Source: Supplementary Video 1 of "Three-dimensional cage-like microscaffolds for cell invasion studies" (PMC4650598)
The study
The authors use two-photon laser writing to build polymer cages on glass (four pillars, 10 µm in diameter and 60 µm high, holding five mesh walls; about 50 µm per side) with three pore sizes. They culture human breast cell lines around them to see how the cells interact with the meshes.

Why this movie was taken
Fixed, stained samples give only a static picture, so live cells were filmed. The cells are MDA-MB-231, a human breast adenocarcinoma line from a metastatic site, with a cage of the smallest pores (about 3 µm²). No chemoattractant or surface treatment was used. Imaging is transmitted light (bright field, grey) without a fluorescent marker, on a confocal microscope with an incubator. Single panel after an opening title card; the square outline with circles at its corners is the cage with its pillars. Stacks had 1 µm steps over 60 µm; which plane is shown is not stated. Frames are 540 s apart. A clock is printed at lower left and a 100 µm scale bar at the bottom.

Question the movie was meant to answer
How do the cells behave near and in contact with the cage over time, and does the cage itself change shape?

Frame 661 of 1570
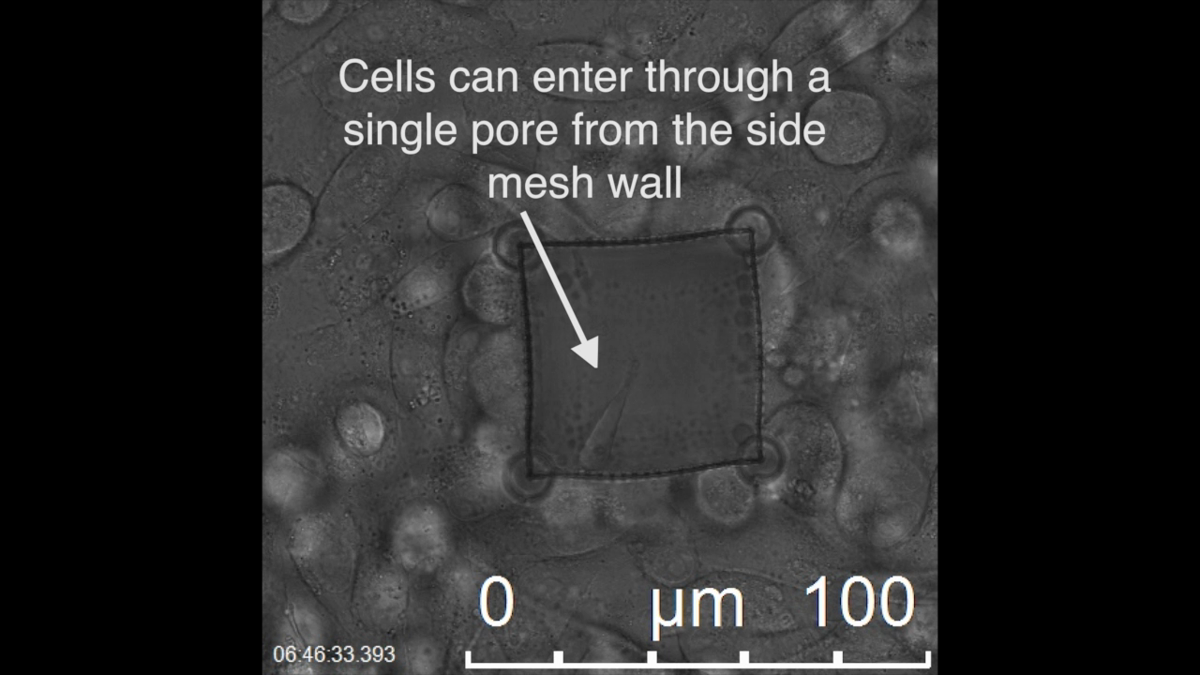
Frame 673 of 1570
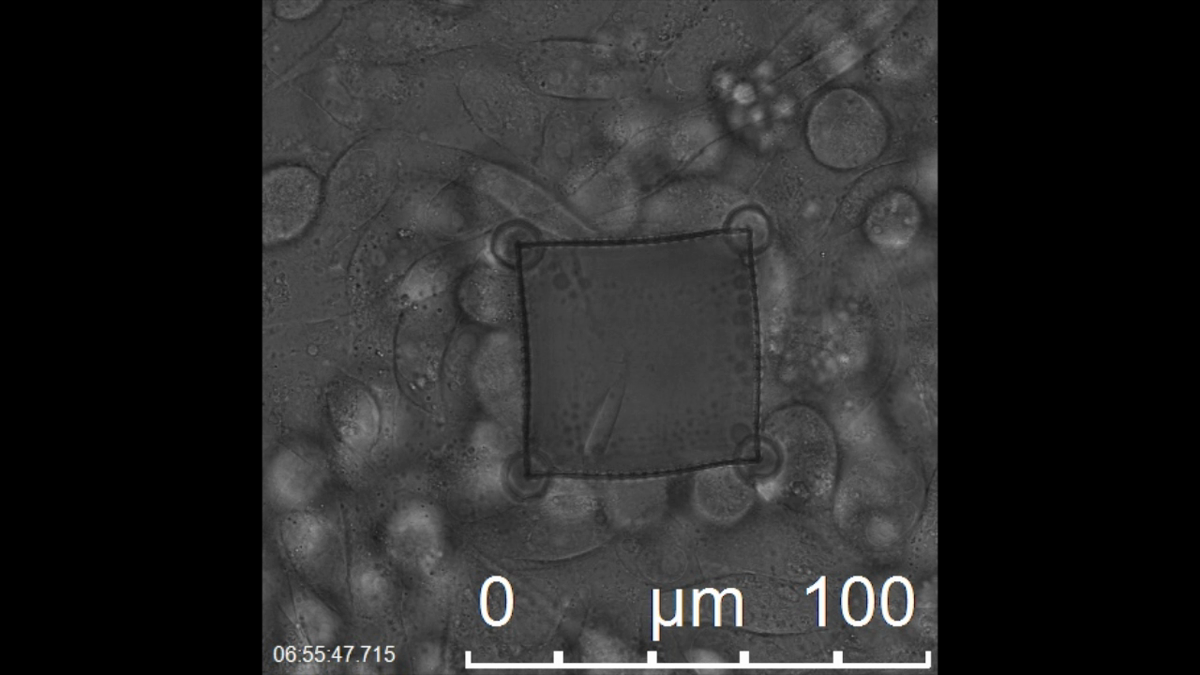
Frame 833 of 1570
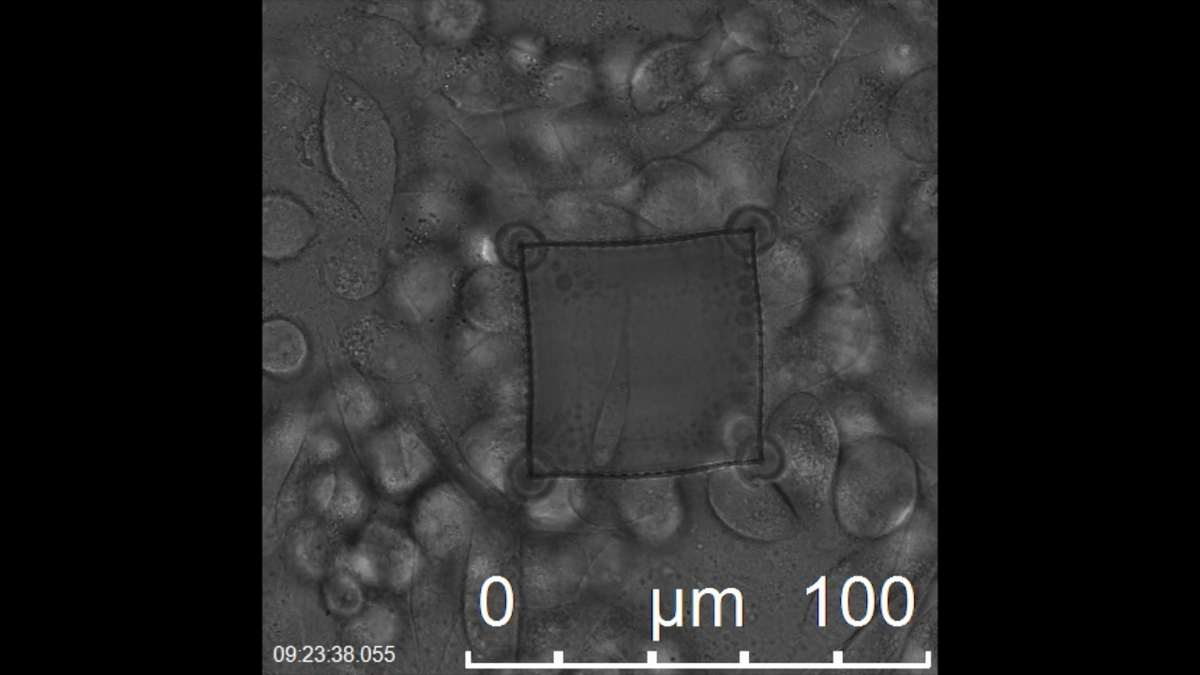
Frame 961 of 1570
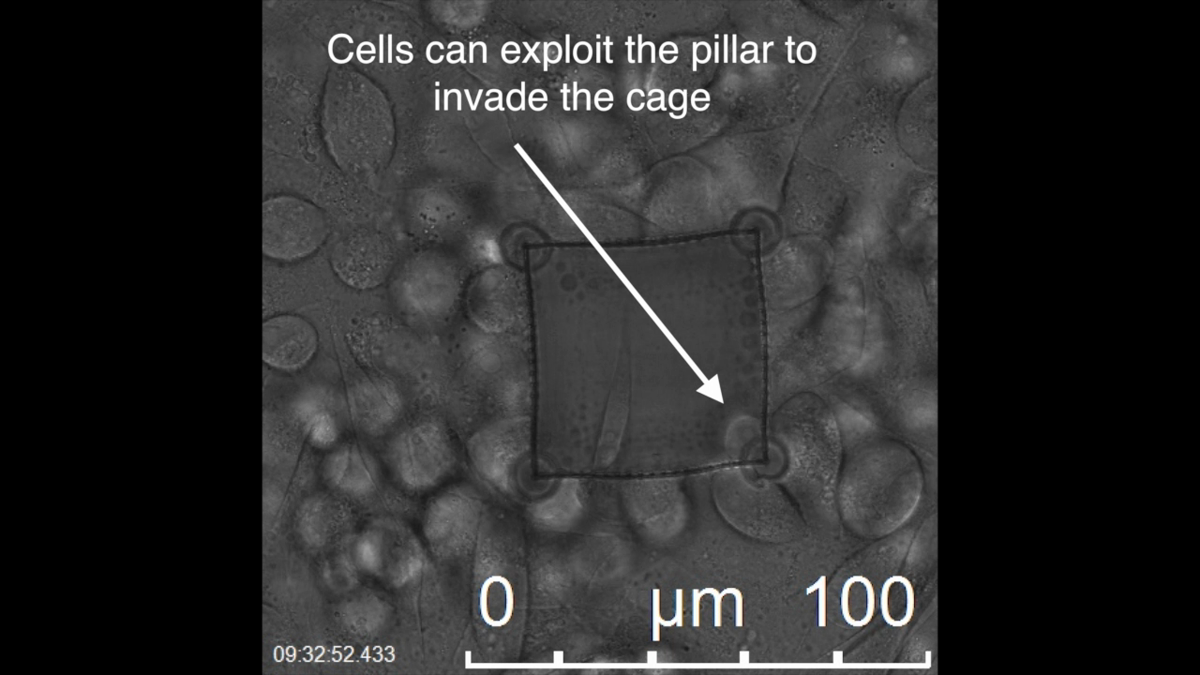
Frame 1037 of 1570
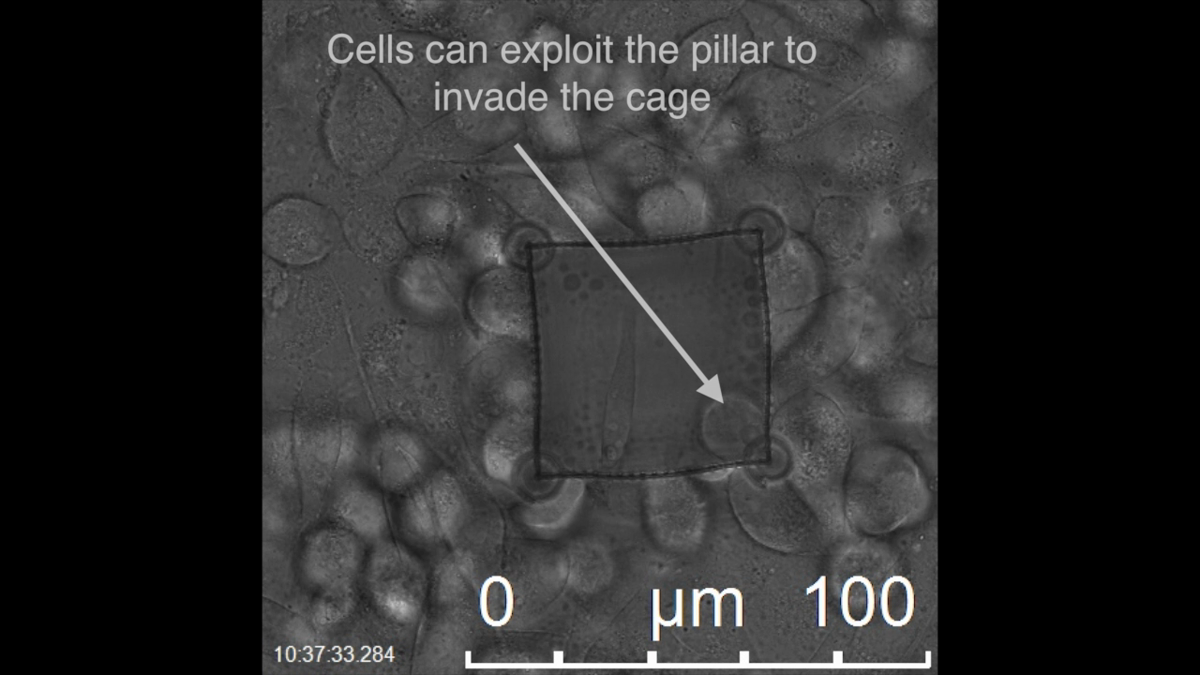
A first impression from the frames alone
The inner spindle may advance in two strokes, each preceded by a bright wedge at its base. Seen: a bright, broad-based wedge sits just inside the lower wall at about 6:00-7:05. The spindle tip then advances in a burst from about 27 to 37 µm by 8:00. After hours with little advance, a similar wedge appears at about 12:46-13:42. The bulk of the spindle then shifts inward by 15:05 with little change in length. The notes treat these as separate events. Inference: cytoplasm, or a stiff organelle such as the nucleus, may accumulate repeatedly at the narrow crossing until contraction pushes or pulls it forward, giving stop-and-go entry. Two repeats are too few to establish a cycle, and focus changes also affect how bright the base looks.

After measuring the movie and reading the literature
Bright cell base precedes filling, not steady strokes
In one cancer cell squeezing into a polymer cage, the part at the wall looked bright three times; the tip jumped forward after only one of these, while the front of the cell also widened during or after all three, and why is untested.

The question was whether an invading breast cancer cell enters the cage in repeated strokes, each prepared by a bright wedge at the pore. Everything here is one cell in one movie, and the parts of the claim about mechanism could not be tested: there is one transmitted-light plane, no nuclear or myosin label and no volume.

The wedges named by the first reader exist. The base is brighter than before entry at 6:00-7:24 and again at 12:38-14:01. The tip advances as the first fades, by eye from about 29 to 39 µm between 7:05 and 7:42. After the last, the bulk sits further in and the rear is a stalk.

The pairing of two wedges with two strokes does not hold. A third bright phase, missed at first, begins at 8:19-8:28 and lasts about three hours, merging into the last one at the very base. A tip burst follows only 1 of 3 bright phases. Phase two begins while the front thins from 4.8 to 2.8 µm, and the late shift is gradual, overlapping the wedge.

A test I added went against my first conclusion. Bright base is followed by a wider front about an hour later (r = 0.66 at six frames; 0 of 43 circular shifts matched the best lag). So a delayed inward movement of content has some support, and front widening accompanies or follows 3 of 3 phases, the first only within error. But the relation rests largely on one refilling event at 9:33-10:10: after 11:05 it falls to 0.22. It does not establish a cycle.

Focus is not fully excluded. The fixed marks do not track the base frame to frame, and a blur control shows the measure can detect small defocus, yet their sharpness changed by 9-13% at the last switch-off and 3-7% at the first. A patch outside the wall also dims as wedge one vanishes. Brightness here is not an amount; that it reflects local height or roundness is inference.

The paper shows this spindle in Fig 3D as single-pore entry and gives no entry kinetics. Slow-then-fast pore passage is known with labelled nuclei (PMC6627020), and fluctuating protrusions with failed transfers are known in this line (PMC11338266). Supplementary Video 2 gave no comparable base. What remains is one irregular entry with a possible reversal.

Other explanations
(1) Repeated build-up at the pore, then a contraction stroke (first reader), about 20%. FOR: wedge 1 and the tip burst; front widening follows bright base (r 0.66). AGAINST: tip burst in 1 of 3; phase 2 starts with front thinning; last transfer is gradual, during the wedge. Contraction untested. 
(2) The nucleus is the wedge, about 15%. FOR: smooth body with round inclusions at 7:05-7:33 and 8:19-9:14; Fig S8 shows stained nuclei at S pores. AGAINST: inclusions change between frames; could be vesicles. 
(3) Small focus or plane change makes the brightness, about 15%. FOR: mark sharpness shifts up to 13% at the third switch-off and 3-7% at the first; outside patch dims with wedge 1. AGAINST: shifts lie within or near the usual range; no frame-to-frame relation; cage background steady.

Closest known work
Nearest: PMC6627020 (opened, passages). HT1080 nuclei slow in small pores, then accelerate with recoil; labelled, with statistics. Same: slow-then-fast pore passage. Different: cell line, labels; here one burst in one unlabelled cell. 
PMC11338266 (opened, passages): MDA-MB-231 in hydrogel channels; protrusions form repeatedly, some retract, nuclear transfer often fails in narrow ones. Same line, similar fluctuating entry. 
PMC7552489 (opened): MDA-MB-231 pass 8 µm pores nucleus first; no wedge. 
PMC7480866 (abstract in search only): push-pull and rear-squeezing model. 
Left as new: only the single-cell sequence of base brightening, front thinning and refilling inside the mesh; no search hit describes it.

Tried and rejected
First registration locked on picture borders, a second hit its search limit; replaced. First brightness normalisation, and its focus correlations of 0.65 and 0.76, were spoiled by the annotation arrow; replaced. The by-eye width range in my first version (6.1 to 3.3 µm) is replaced by traced edges. My first claims that brightness does not predict movement and that neighbouring cells are steady were too strong; withdrawn. A donor cell emptying outside was looked for: the patch dims at the right time, but neighbours rearrange too. Tip positions remain by eye.

